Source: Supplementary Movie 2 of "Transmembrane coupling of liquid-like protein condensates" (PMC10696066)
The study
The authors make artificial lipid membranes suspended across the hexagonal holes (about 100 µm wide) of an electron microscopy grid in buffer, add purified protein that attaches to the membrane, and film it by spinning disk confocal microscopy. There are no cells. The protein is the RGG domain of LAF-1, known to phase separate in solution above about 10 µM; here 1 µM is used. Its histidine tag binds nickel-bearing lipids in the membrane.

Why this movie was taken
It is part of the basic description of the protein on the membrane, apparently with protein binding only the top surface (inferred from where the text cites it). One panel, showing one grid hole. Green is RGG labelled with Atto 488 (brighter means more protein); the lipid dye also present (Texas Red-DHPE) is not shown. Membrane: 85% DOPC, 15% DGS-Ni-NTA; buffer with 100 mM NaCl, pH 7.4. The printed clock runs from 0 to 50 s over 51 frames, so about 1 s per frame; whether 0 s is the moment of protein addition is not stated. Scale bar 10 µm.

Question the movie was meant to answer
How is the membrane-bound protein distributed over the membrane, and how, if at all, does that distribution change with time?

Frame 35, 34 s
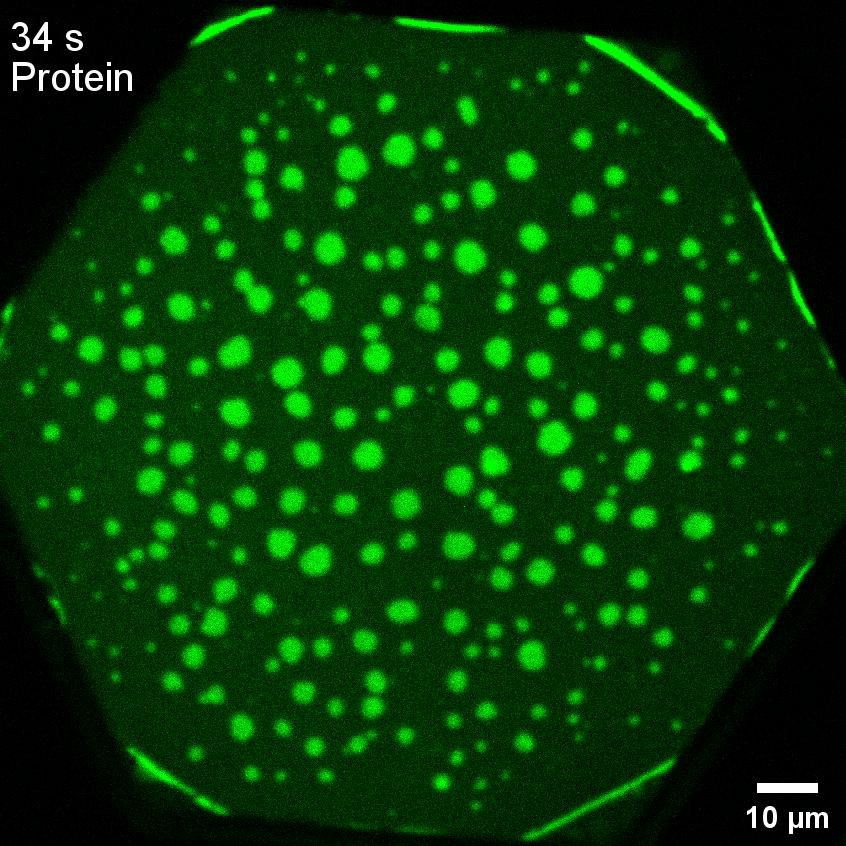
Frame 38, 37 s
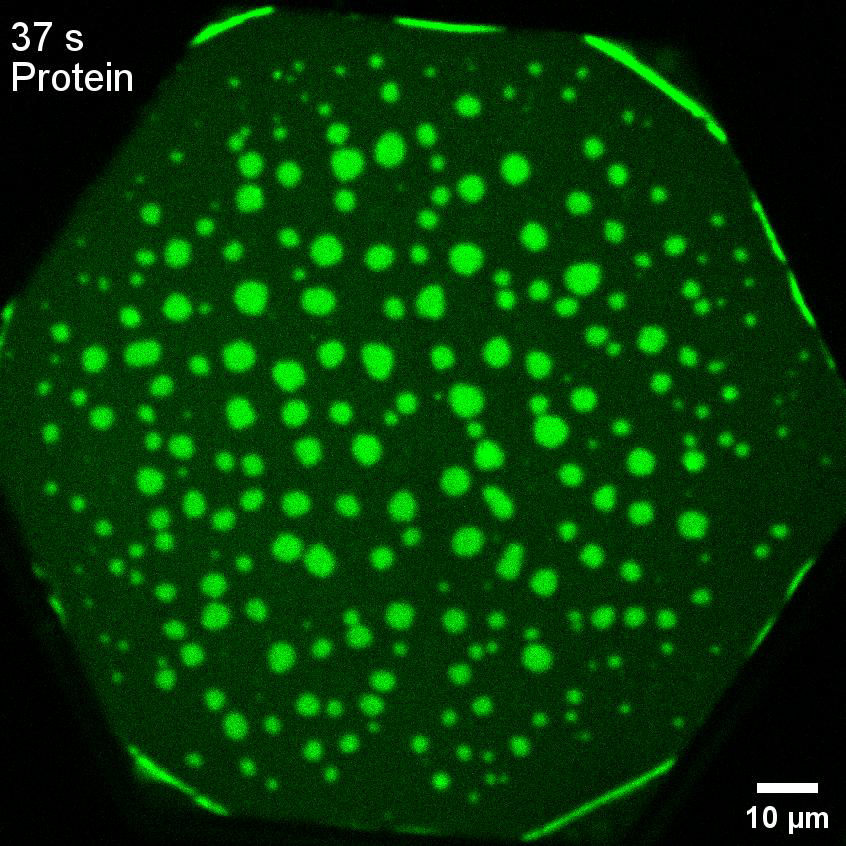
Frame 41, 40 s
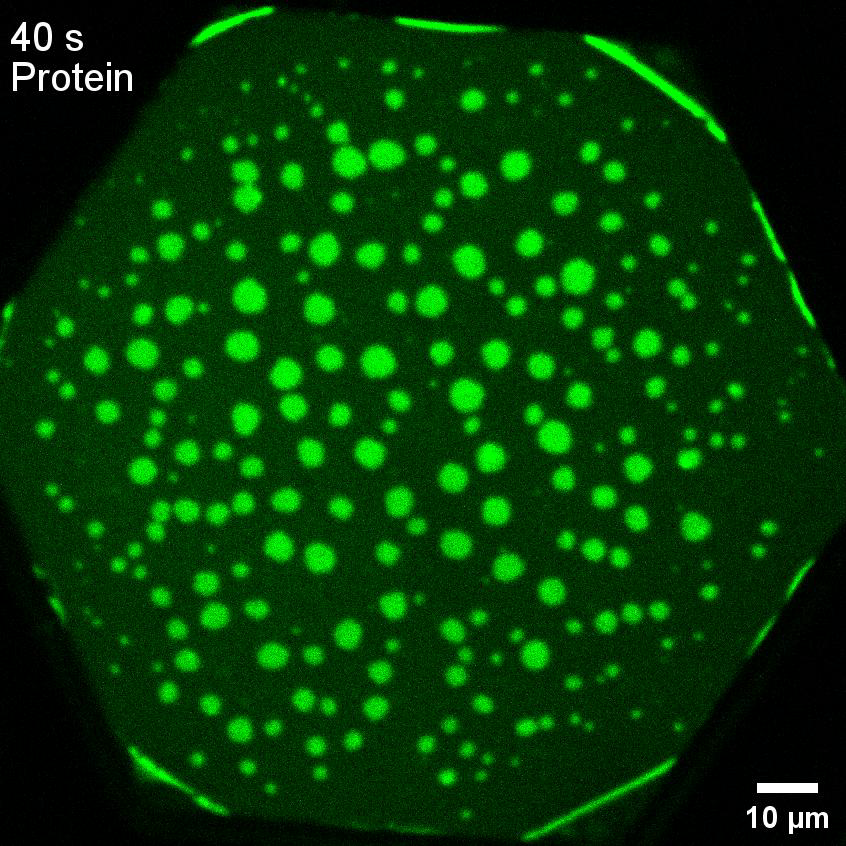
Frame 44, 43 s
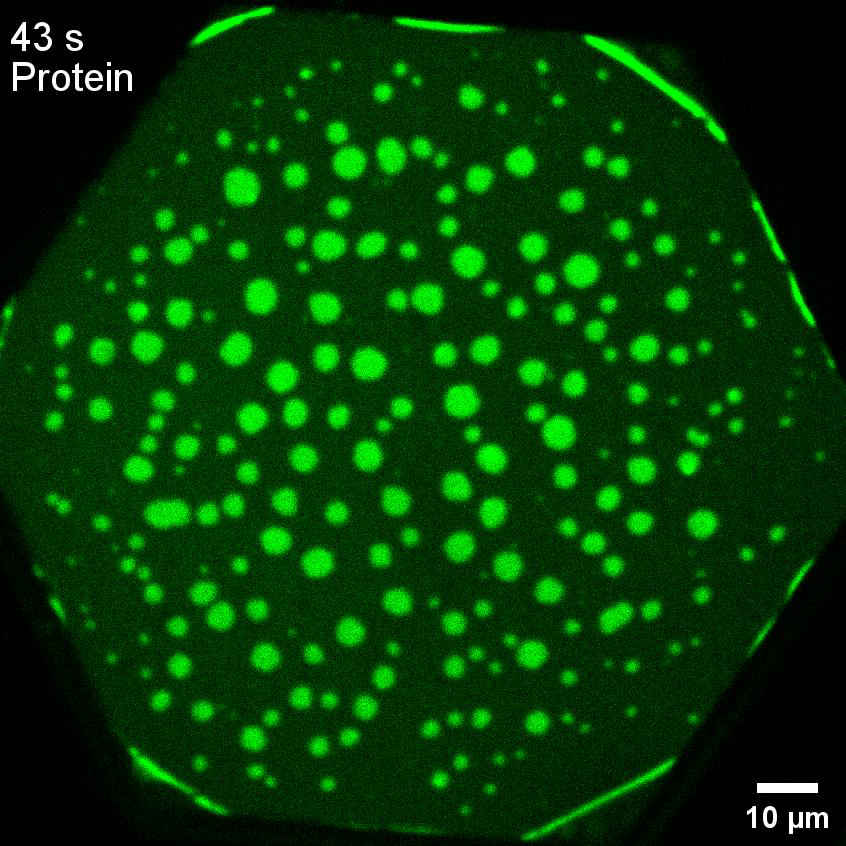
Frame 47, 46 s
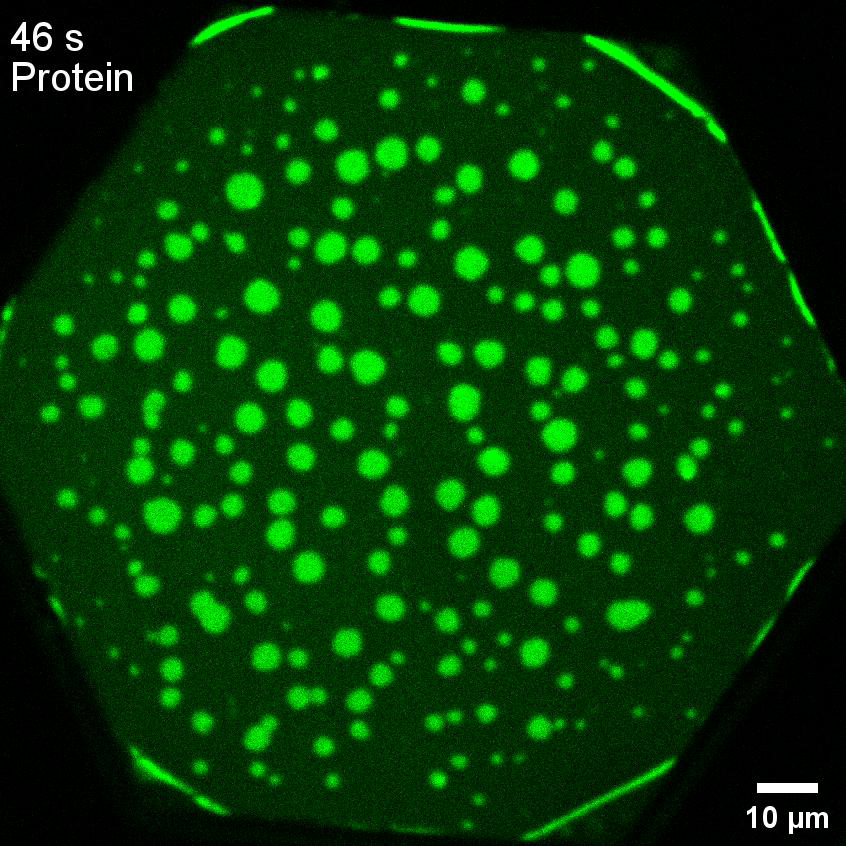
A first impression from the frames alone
Some neighbouring liquid domains neither fuse nor separate, but hold a nearly constant small gap for 10-18 s. Seen: the two large domains near the top, each about 5 µm across, stay roughly 6-8 µm apart centre to centre from about 32 s to 50 s, and about 6-7 µm for the last 10 s, with a dilute gap of about 1-2 µm. At least two other pairs keep gaps of about 1-3 µm for many seconds. Over the same period other pairs fuse and round within seconds, so the domains remain liquid and able to fuse. These distances are rough readings from contact sheets. Established: free diffusion should change a gap steadily, by closure or separation; membrane-attached condensates can bend membranes, and bent inclusions under tension can repel. Inference: a preferred spacing would suggest short-range repulsion (dimpled or bulged domains, electrostatics, steric hindrance by the protein layer) balanced by crowding from other neighbours. The plainer alternative is slow relative diffusion with selective attention to pairs that did not fuse.

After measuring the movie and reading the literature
Neighbouring droplets linger unfused without a fixed gap
Some neighbouring protein droplets on an artificial membrane stay within a few micrometres for 10-20 seconds without merging, but the gap wanders and shows no preferred value; the droplets' shared motion accounts for much, perhaps all, of the lingering.

Protein-rich RGG domains in this movie drift, collide and fuse, and the first reader noticed neighbours that do neither for many seconds. That is partly true. Of the three named pairs I could measure two, and neither held a constant gap for the time claimed. The top pair stays unfused for 20 frames while its gap wanders between 0.9 and 2.9 µm; the second is mostly approaching and holds near 0.9 µm for only 5 frames. Lingering itself is common: 59 of 229 pairs of large domains that came within 3 µm stayed there for at least 10 frames.

Does lingering need repulsion? The strongest test came out mixed, so I give it first. I measured the shared motion of neighbours on frames 6-19 and used it to simulate frames 21-51 with no force between domains. The simulation gave 42±5 long stays against 59 observed, and 11±4 tight holds against 23. Independent discs gave 28±4 and 5±2. Shared motion learned elsewhere therefore closes about half of the difference, not all. Shared motion measured on the same frames is stronger, and then the simulation nearly agrees (52-55 long stays, 17-22 tight holds), but that comparison is partly circular, and it gives too many stays of 20 frames. No simulation produced as many close pairs as the movie.

What is seen directly is that near neighbours change their gap slowly: motion along the line of centres is roughly halved, while sideways motion is hardly reduced. Movie 1, nine holes pooled, shows the same directional pattern at one-minute intervals. Flow in the membrane and water is the natural cause, as in soap films, but that is inferred; nothing was varied to test it.

The preferred gap itself fails its tests. Neighbours are fewer, not more, at 1-2 µm, just as in the no-force simulation. The mean gap change there is near zero, whereas a simulated 5 kT repulsion, used as a positive control, gives a clear outward drift. Successive gap changes are not anticorrelated, as a trap would require. The outward drift below 1 µm appears without any force, because pairs that move inward fuse and leave the sample.

A weak barrier or extra lubrication in the last micrometre remains possible and could supply the unexplained holds; blur hides the final approach.

The paper reports fusion and coarsening, but in the text passages, Figs 1, 3, 6 and supplement captions I found no analysis of gaps or domain motion. Slower diffusion of larger lipid domains is known, as is repulsive spacing in other membranes. What is left as new is modest: measured pair coupling among fusing protein domains, in one movie.

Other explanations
1. PREFERRED SPACING at a 1-2 µm gap, from repulsion balanced by crowding: about 5%. Against: pair correlation 0.62 and 0.66 at 1-1.5 and 1.5-2 µm (no-force simulation 0.62, 0.70), a deficit, not a peak. Mean gap change 0.02±0.03 and 0.02±0.02 µm/s (no force 0.08, 0.04; 5 kT positive control 0.23, 0.14). Successive gap changes not anticorrelated: -0.008 [-0.09, 0.09] at 0.6-1.5 µm. For: 0.96 observed against 0.84±0.07 at 2-2.5 µm is slightly high, and the excess of holds over the held-out simulation is unexplained.
2. WEAK SHORT-RANGE BARRIER or stronger lubrication below about 0.6-1 µm, added to coupling: about 20%. For: shortfall of the held-out simulation; g 0.26 observed against 0.16±0.05 at 0.2-0.6 µm. Against: outward drift there equals the no-force case (0.37 against 0.38). Adding lubrication fits >=10 frames (60) and tight holds (24), but over-predicts >=20 frames (14.1 against 5). A 2 kT repulsion gives 0.14 drift at 1-1.5 µm, too high, but gap counts alone do not exclude it.
3. INDEPENDENT DIFFUSION with selective attention: under 5% as the full account (27.6±4.1 stays of >=10 frames against 59; 5.1±2.1 tight holds against 23). Selective attention does explain the word 'constant'.
4. ARTEFACT of tracking: segmentation choice shifts gaps by 0.3-0.5 µm but cannot create holds; no identity breaks by my criterion in 4020 domain-frames.

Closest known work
Nearest: PMC6023006 (opened), review: micron-sized lipid domains in free membranes diffuse as about 1/R. Same: here MSD scales as r^-0.89 (frames 6-19) and r^-0.92 (frames 21-51). Differs: lipid domains, and single-domain diffusion in the passages read. It cites Stanich et al. 2013 on coarsening of lipid domains, which I did not open and did not find by search.
PMC4379181 (opened): pair-correlated motion in soap films. Same: correlation along the line of centres in a fluid sheet. Differs: beads that do not fuse.
PMC11358708 (opened): solid plates in vesicles hold spacings by bending; also cites repelling bulged fluid domains. The proposed repulsion exists elsewhere; its signs (lattices, suppressed motion) are not seen here.
PMC10608175 (opened): theory of nanometre-scale barriers to lipid domain fusion, too short for a 1-2 µm gap.
Left as new: measured pair coupling between fusing protein condensates on a membrane, in one movie.

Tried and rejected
Fixed-threshold segmentation merged close pairs; replaced by local half-maximum with splitting. Fate-by-gap fractions count ended tracks as 'lost' and were not relied on; held fraction for starting gaps 0.8-1.3 µm was 0.26 observed, 0.16 coupled, 0.10 independent, so they too leave an excess over coupling. Outward drift below 1 µm (0.17-0.37 µm/s) looked like repulsion, but no-force discs show the same because pairs moving inward fuse and leave the sample. Movie 1's outward drift (0.5-1.4 µm per minute below 3 µm) may be the same bias; it was not simulated, so it does not speak against repulsion there. First Movie 1 segmentation found no holes. A track-break correction had no effect, as no breaks met the criterion.

